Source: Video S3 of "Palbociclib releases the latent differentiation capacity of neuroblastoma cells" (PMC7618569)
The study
The authors treat human neuroblastoma cell lines with palbociclib (PB), a drug that inhibits the cell-cycle kinases CDK4 and CDK6, and examine how the cells respond in culture, in their gene expression and chromatin, and in mouse tumour models.

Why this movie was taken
It is part of the basic description of the response to PB alone, filmed in several lines. This one shows SH-SY5Y, an adrenergic-type human neuroblastoma line (ALK F1174L mutant). Left panel: DMSO, the vehicle control. Right panel: PB, used at 1 µM in the study's cell culture work. The images are label-free, greyscale, apparently phase contrast, from an Incucyte live-cell imager; there is no fluorescent marker. According to the methods, wells were imaged every 6 h over 5 days of treatment and the videos were stabilised and exported at 10 frames per second. The printed clock runs from 0d 0h 0m to 5d 0h 0m. Scale bar 400 µm; each field is about 1.75 x 1.29 mm.

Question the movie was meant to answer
Over five days, how do the number, shape, arrangement and survival of the cells compare between PB and vehicle?

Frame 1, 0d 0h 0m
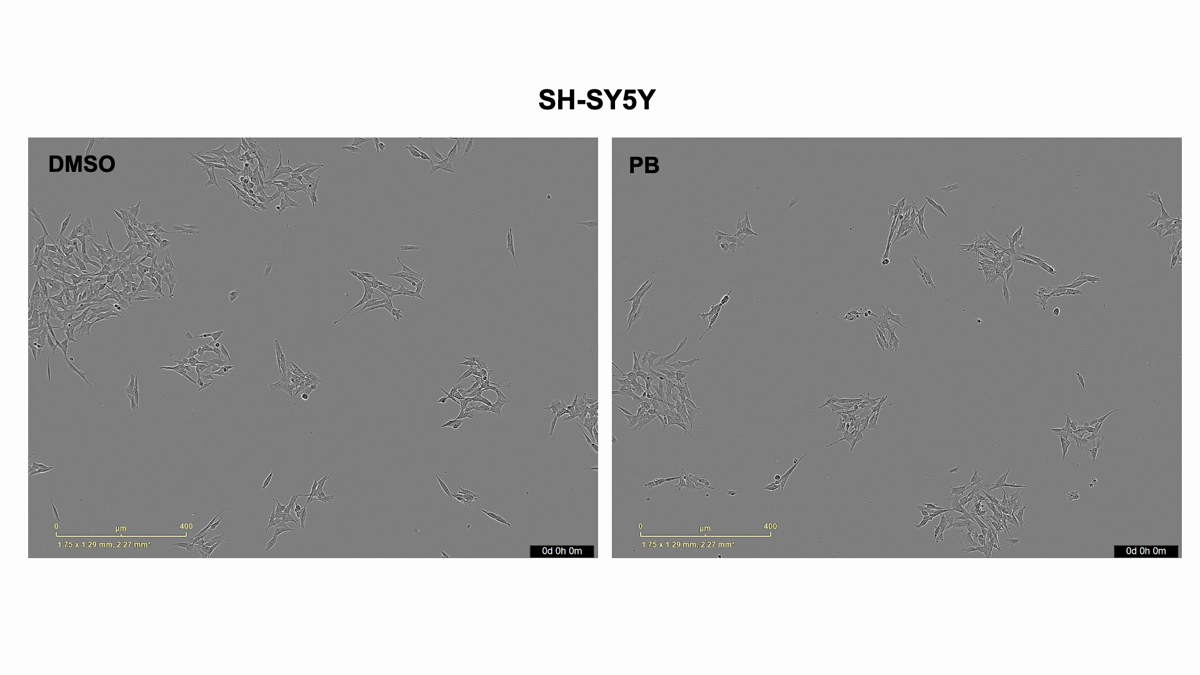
SH-SY5Y cells are tumour counterparts of sympathoadrenal neuroblasts: they keep dividing but retain part of a neuronal programme. Mutant ALK gives them a constant growth signal, which probably helps sustain cyclin D. Cyclin D with CDK4/6 phosphorylates RB, freeing E2F to switch on the genes for S phase. In other RB-competent cells, palbociclib blocks this step and holds cells in G1, so cells already past it can usually still finish one division. In developing neuroblasts, leaving the cycle is coupled to differentiation, so the experiment asks whether blocked cells simply stop, die, or change form.

At time zero the two wells are in much the same state, with no drug response visible yet. The cells are attached and spread, spindle-shaped to polygonal with short tapered processes, and they sit in loose islands with a few singles between them. The islands probably reflect daughters staying together after division, as well as cell-cell adhesion. A few rounded, bright-edged cells sit on or beside the islands; they could be in mitosis, dying or loosely attached, which one still cannot settle. Most of the substrate is empty, so space does not yet limit growth. The vehicle field starts with more cells, including one large colony, so growth should be judged against each well's own start.

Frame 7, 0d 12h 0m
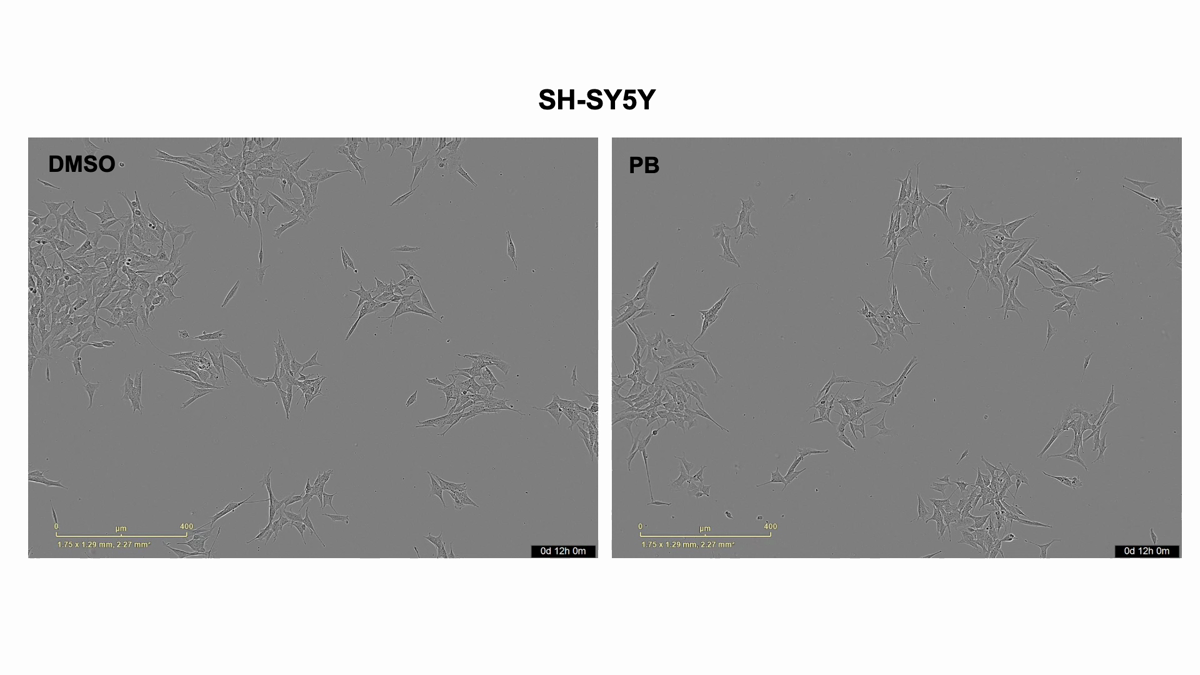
Both populations are spreading, moving and probably dividing, and palbociclib has not yet visibly set them apart. Islands in each well loosen and send cells outward along pointed leading processes, while some neighbours stay attached, so the colonies change outline without dispersing. This motility depends on actin and adhesion turnover rather than on CDK4/6, so it should continue even if RB is already being dephosphorylated.

The cells of each well now cover about a third more substrate than at the start, by the same fraction in vehicle and PB. Spreading explains part of this, but more cell bodies can be made out in both, so some division is likely. One vehicle island contains several rounded cells at 6 h and mostly flat, spread cells at 12 h, which fits mitotic rounding followed by daughters respreading, though mitosis is much shorter than the 6 h sampling, so individual divisions cannot be followed. Drug-treated cells already past G1 could still be dividing.

A long, thin process now extends from the large PB colony toward an outlying cell, but vehicle cells make tapered processes too, so it is not evidence of differentiation. Widespread death is not apparent.

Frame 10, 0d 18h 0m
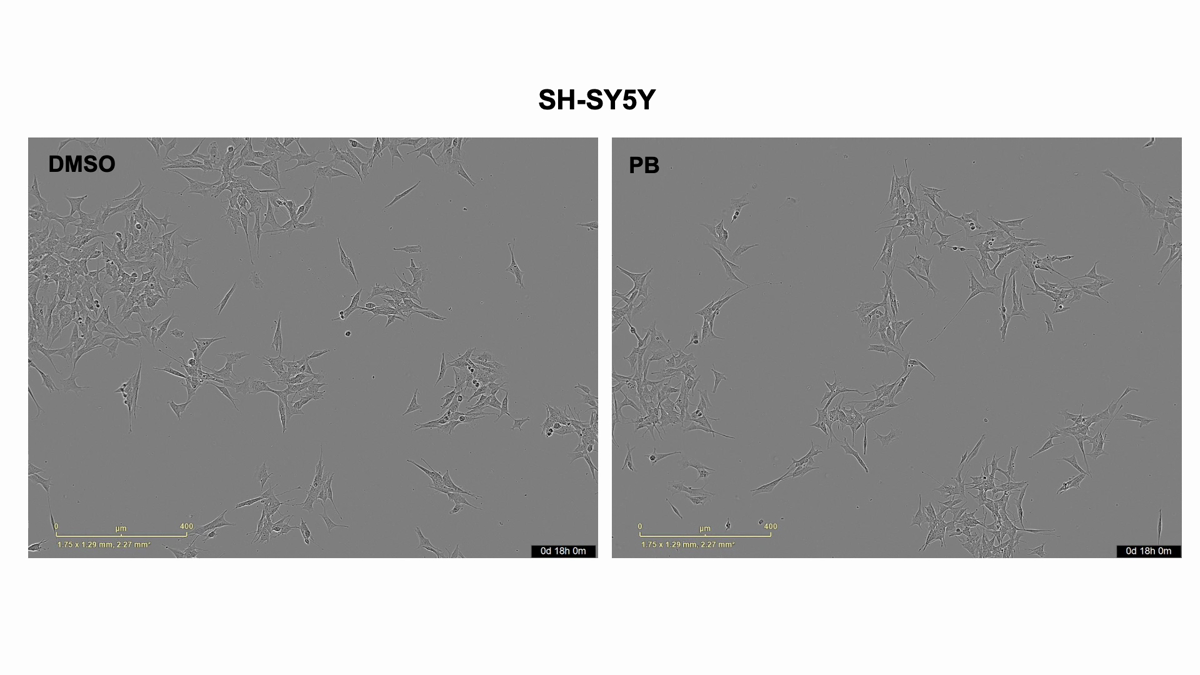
Cells in both wells are still probably entering mitosis. Compact, rounded cells, some in pairs, now stand out in several vehicle islands that were mostly flat at 12 h, especially two toward the right of that field. Pairs fit sister cells that have just divided, although small dark bodies could also be dying cells, and one snapshot cannot separate the two.

Palbociclib-treated cells show fewer rounded forms but still some, including a pair beside an upper island. If these are divisions, they fit cells that were past the CDK4/6-dependent step when the drug arrived. The vehicle field has more cells to round up, and the occupied area has grown by the same fraction in both wells, about one half, so there is no sign of arrest yet.

Migration continues in both: neighbouring islands approach or link up, and PB cells now nearly bridge two central islands. The long process from the large PB colony is no longer evident, so that one was transient, while another PB cell trails a new one.

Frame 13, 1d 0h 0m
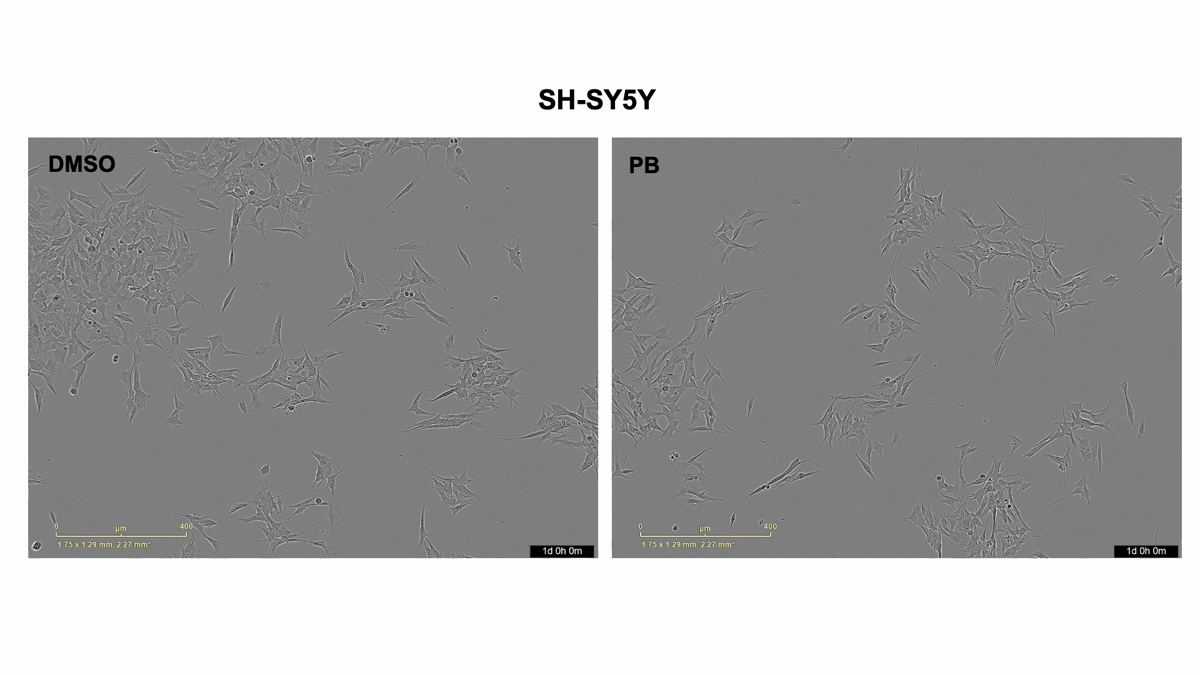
Many of the cells that were rounded at 18 h have probably divided and respread. The vehicle islands toward the right are now mostly flat and tightly packed, and in PB the small rounded pairs beside the upper islands have given way to spread cells. This favours mitosis over death for many of them, though loss or detachment of some is possible. The large vehicle colony looks denser. Fresh rounded cells persist in both wells in similar numbers, and each population now occupies about 1.7 times its starting area, so PB has not visibly slowed growth at one day. In other work, 1 µM palbociclib had already shifted neuroblastoma lines toward G1 by 24 h (PMC4518532); here, divisions completed before the block took hold could account for the growth.

PB cells are also making very fine, long extensions. The upper-island process already present at 18 h is still there, roughly 200 µm long, and its tip now meets a cell of the central group, so some of these extensions last at least 6 h. A second thin process reaches into empty substrate. Neurite-like outgrowth is possible, but so is stretching between migrating cells, and two examples do not establish a drug effect.

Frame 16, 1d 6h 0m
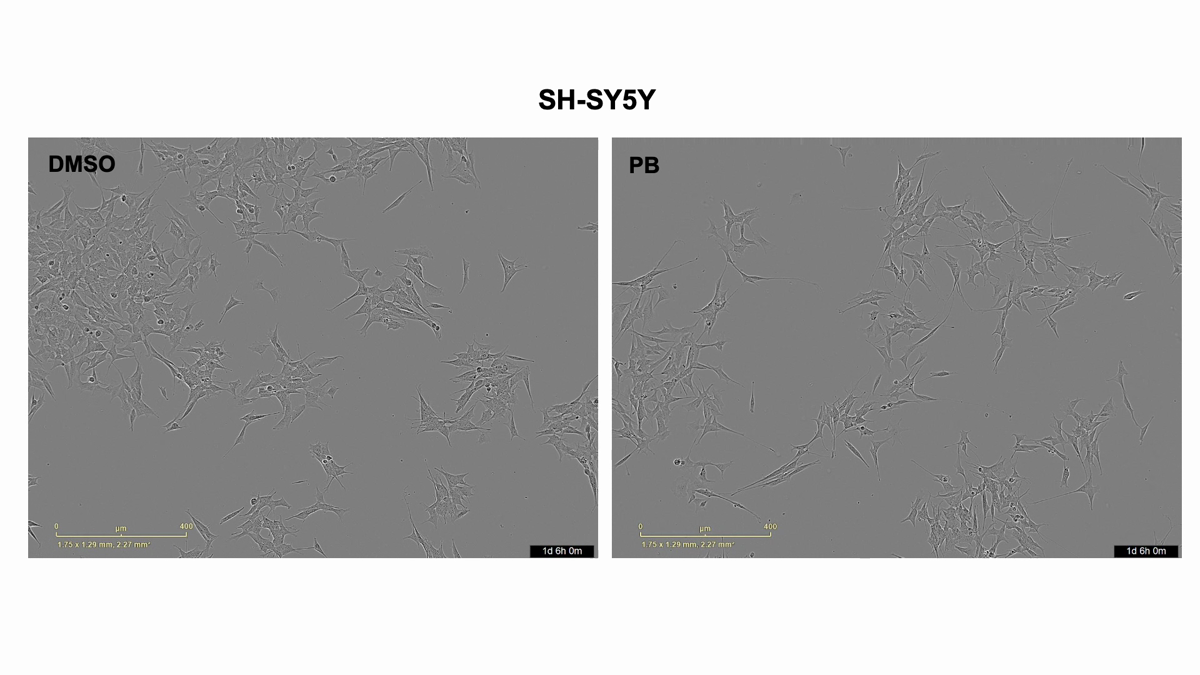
Vehicle cells are still cycling and their colonies are starting to merge. Rounded cells, several in pairs, are now scattered through the large colony and the upper islands. A dumbbell-shaped pair just outside the large colony at 1d 0h, which resembled a late division, is no longer there as a rounded pair; its daughters may have respread, or it may have detached. The large colony also sends elongated cells across to the island below, while a chain of cells joins an upper island to the central one. Migration probably explains most of this bridging within 6 h, with new daughters adding to the crowding.

PB cells remain motile too: the lower spindle-shaped cells now reach toward the central island, and the upper groups have rearranged. The first difference between the wells is in rounding: vehicle now shows about three times as many rounded bodies, where the two were alike at 1d 0h. That is more than the difference in density explains and fits a falling supply of PB cells to mitosis. The cells already made are still there, however, and both wells have grown to about 1.8 times their starting area, so arrest does not yet show in the total. The long process from the upper island can no longer be followed confidently, so stable neurite growth remains unproven.

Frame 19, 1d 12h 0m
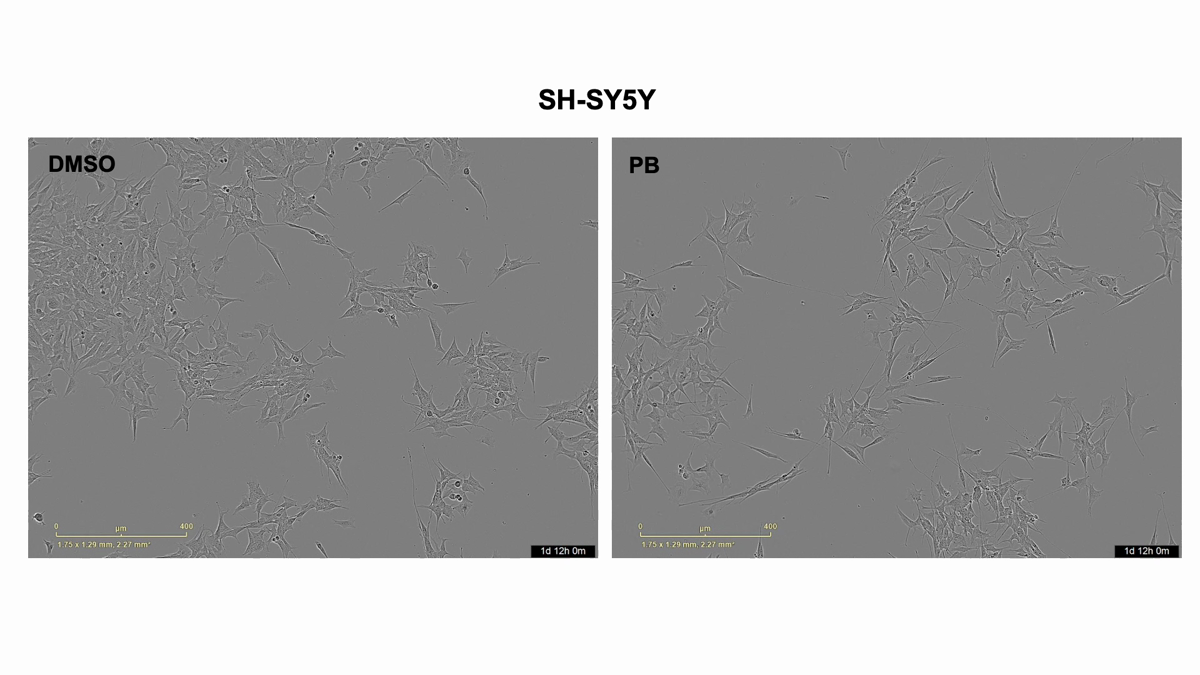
Vehicle cells keep turning over through mitosis while palbociclib-treated cells mostly crawl and rearrange. The lowest right-hand vehicle island, flat at 1d 6h, now holds three rounded cells, two of them paired. In the island above, the earlier rounded cells are gone and others sit near its lower edge. Asynchronous cycling best explains this turnover, though some cells could have died. The large vehicle colony now runs almost continuously into the islands beneath it.

PB cells show no comparable wave of rounding, consistent with fewer reaching mitosis. A rounded cluster beside the small lower-left group is present in both frames; if these are the same cells, 6 h is too long for ordinary mitosis, so dying or loosely attached cells are likelier. The large PB colony stays open, and the lower spindle cells have lost their approach to the central island, so that contact was transient.

A vehicle cell now carries a thin process roughly 200 µm long, further evidence that such extensions are not drug-specific.

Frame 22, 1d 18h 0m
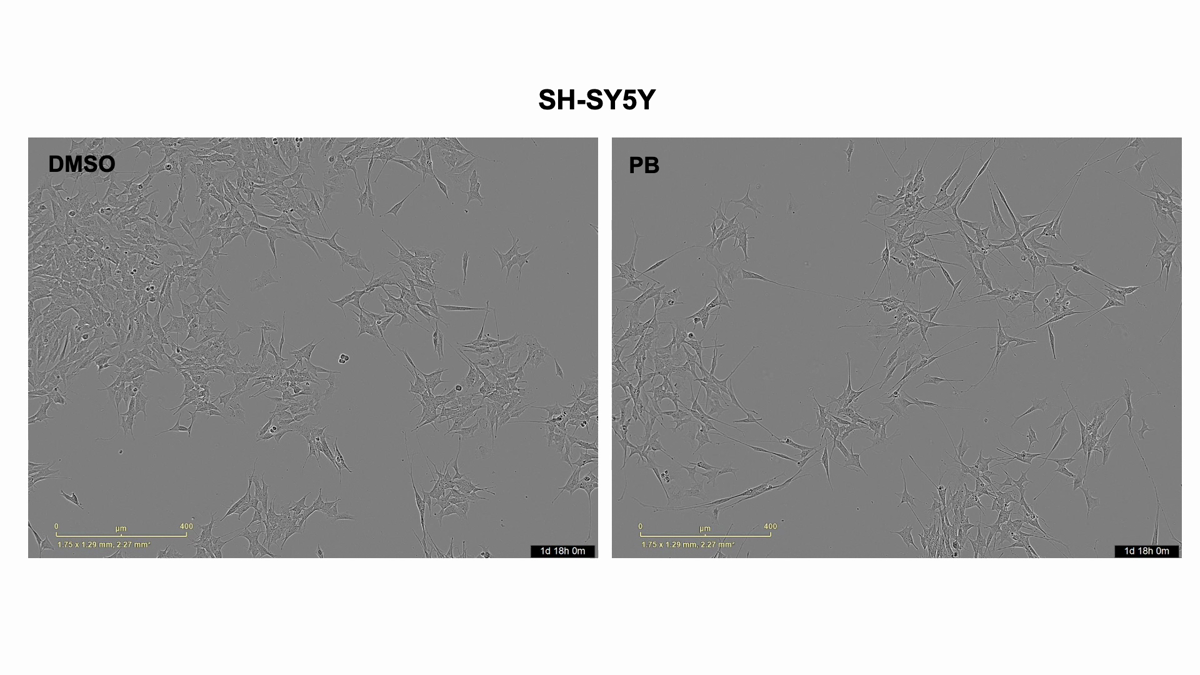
Vehicle cells are completing divisions and adding to their colonies, while palbociclib-treated cells mostly change partners and stretch out. The lowest right-hand vehicle island, which held three rounded cells at 1d 12h, is now almost entirely flat and spread, as expected if they divided and reattached. The large colony has filled in and pushed its lower margin outward, probably by both proliferation and migration. A tight clump of rounded cells now sits alone between vehicle islands; its isolation makes detached or dying cells as plausible as mitosis.

PB cells have roughly doubled the area they occupied at the start, and only now do they begin to fall behind vehicle, which has reached about 2.3 times its own start. A lag of this kind is expected if cells already past the block divide once and G1 arrest then spreads through the population. A few rounded cells beside the left-hand groups mean neither division nor death can be excluded. Spindle cells now bridge the left colony and the central island, while the chain to the right-edge group has broken. Motility therefore persists. Several upper PB cells look narrower and more elongated, with fine processes, a possible early shape change but not yet evidence of neuronal differentiation.

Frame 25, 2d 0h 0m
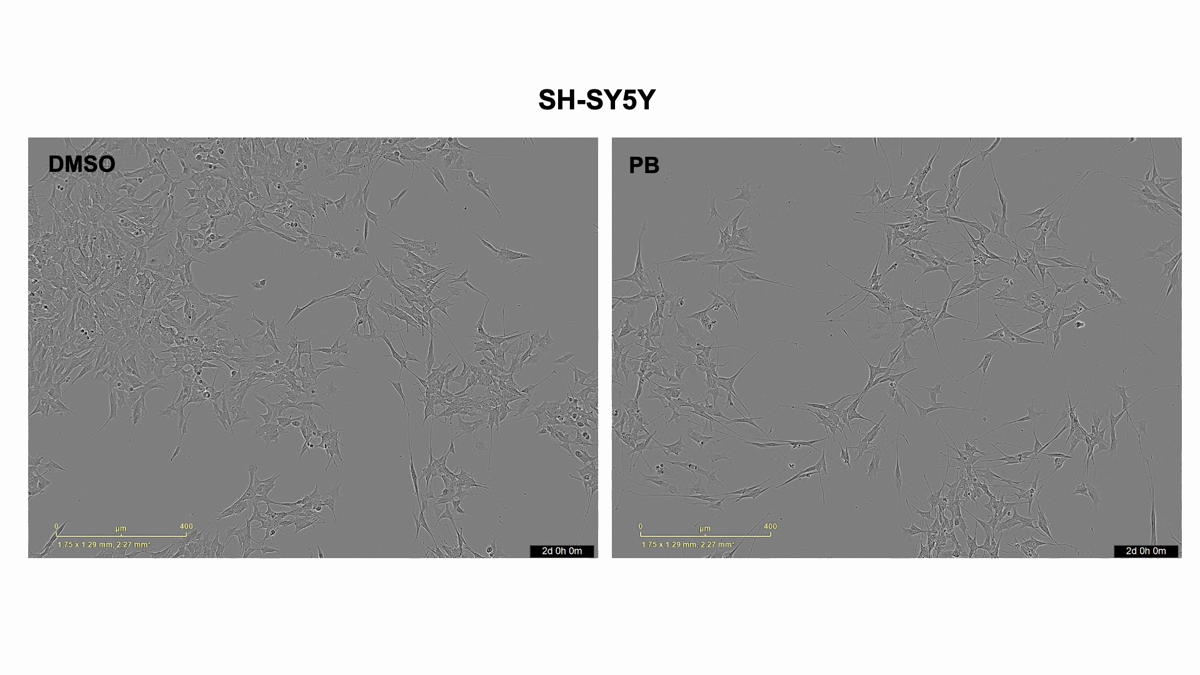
Palbociclib-treated cells are putting more of their visible change into shape than into number. Upper and central PB cells now carry many fine, straight processes, some branching or ending in small swellings, and cells between these groups form an open mesh. One process near the lower right edge, roughly 300 µm long, spans much the same path as at 1d 18h, so it has persisted while its neighbours moved. That strengthens the case for neurite-like outgrowth as cells leave the cycle, but tethers stretched between separating cells could look similar, and no marker shows neuronal identity. A few rounded cells remain, including a bright, irregular one beside the right-hand group that could be dying or dividing; there is no widespread death.

Vehicle cells keep proliferating: rounded cells are scattered through the dense large colony and cluster in the right-edge island, while the upper and lower right-hand islands have joined. The isolated rounded clump is gone from its earlier position, by detachment, respreading or movement.

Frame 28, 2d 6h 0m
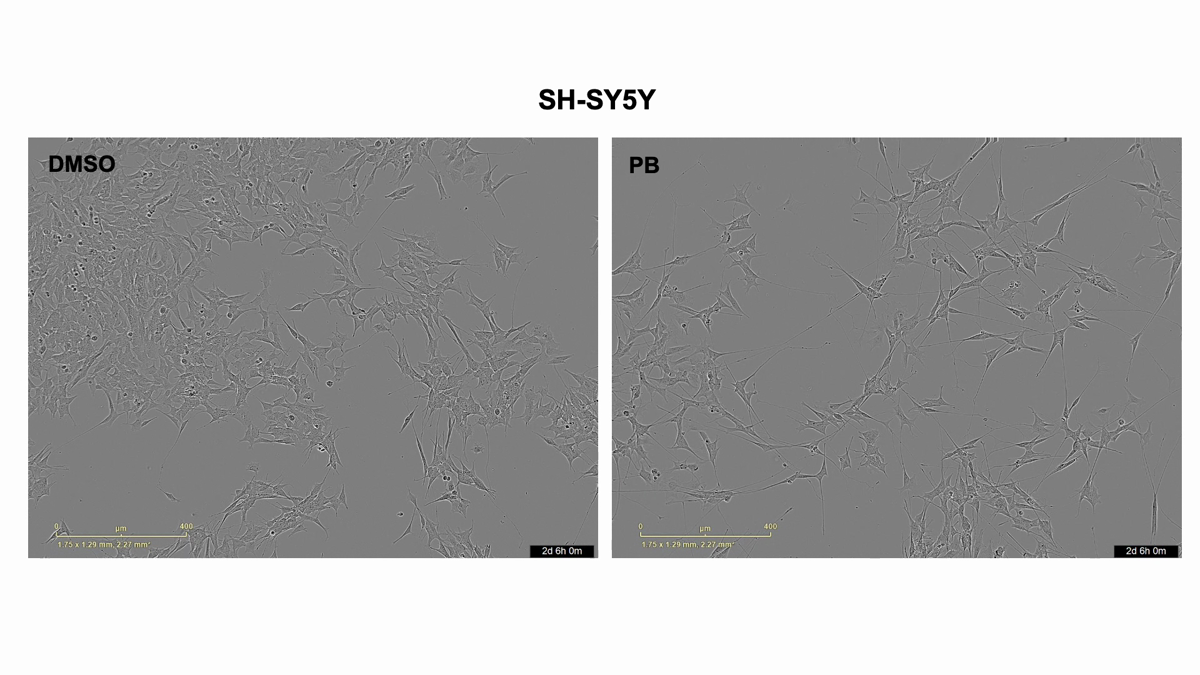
Vehicle cells are cycling out of step across the wells, so different regions divide at different times. The large colony now holds many more small rounded cells along its left side, several in pairs, consistent with a local burst of mitosis, though the darkest bodies could be dying. The right-edge island shows the reverse: its cluster of rounded cells has largely given way to flat ones, as expected if many divided and respread. Cells from the large colony and the central islands are also migrating into the gap between them.

Palbociclib-treated cells show no comparable increase in rounding, and their occupied area has stopped growing, at about 2.1 times the start, while vehicle gained another tenth in these 6 h. That supports reduced entry into mitosis. They remain motile: one cell pair now lies apart from the upper-central group, still carrying long, fine processes. Other processes link distant lower cells. The upper cell at the end of the roughly 300 µm lower-right process has moved, yet the spindle cell below is still tied to the right-hand group by thin strands along much the same line. A thin process near the upper right has likewise kept almost the same course since 1d 12h. Some of these extensions therefore last many hours, as neurites or as tethers would.

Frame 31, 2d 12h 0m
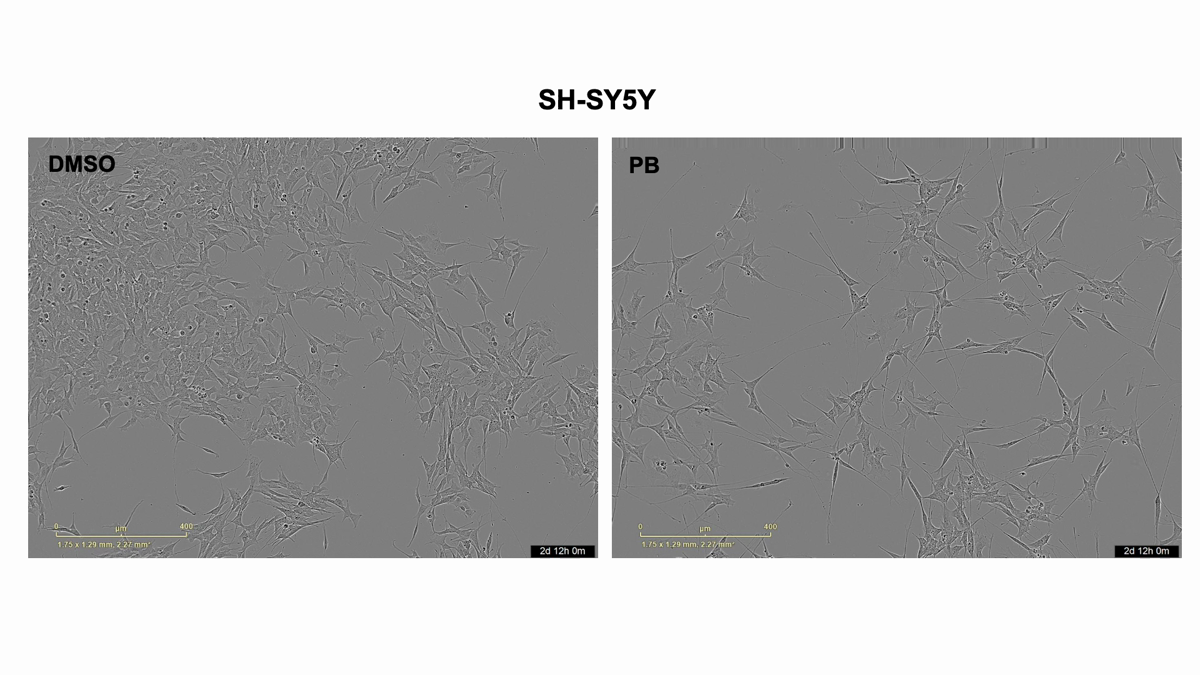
Vehicle cells keep expanding by division and migration, and their separate islands are becoming one sheet. The lower edge of the large colony now joins the small island beside it, and cells cross more of the gap toward the central group. Rounded bodies along its left side are as numerous as at 2d 6h but mostly in new places, so the earlier ones have probably divided and respread while others took their turn. Not all rounded bodies are mitotic, though: two tight clusters near the lower edge of this sheet persist in almost the same places, so dying or loosely attached cells are likelier there.

Palbociclib-treated cells have nearly stopped gaining ground as a population. A loose chain still links their upper and central groups, and the bridge to the left colony has thinned to a few spindle cells and fine processes, so cells shift along these links without clear growth in number. The separated pair keeps long, fine processes, and spindle cells near the right edge are strongly elongated. A vehicle cell also keeps a process of roughly 200 µm, so it is their frequency under PB that hints at differentiation, not their existence.

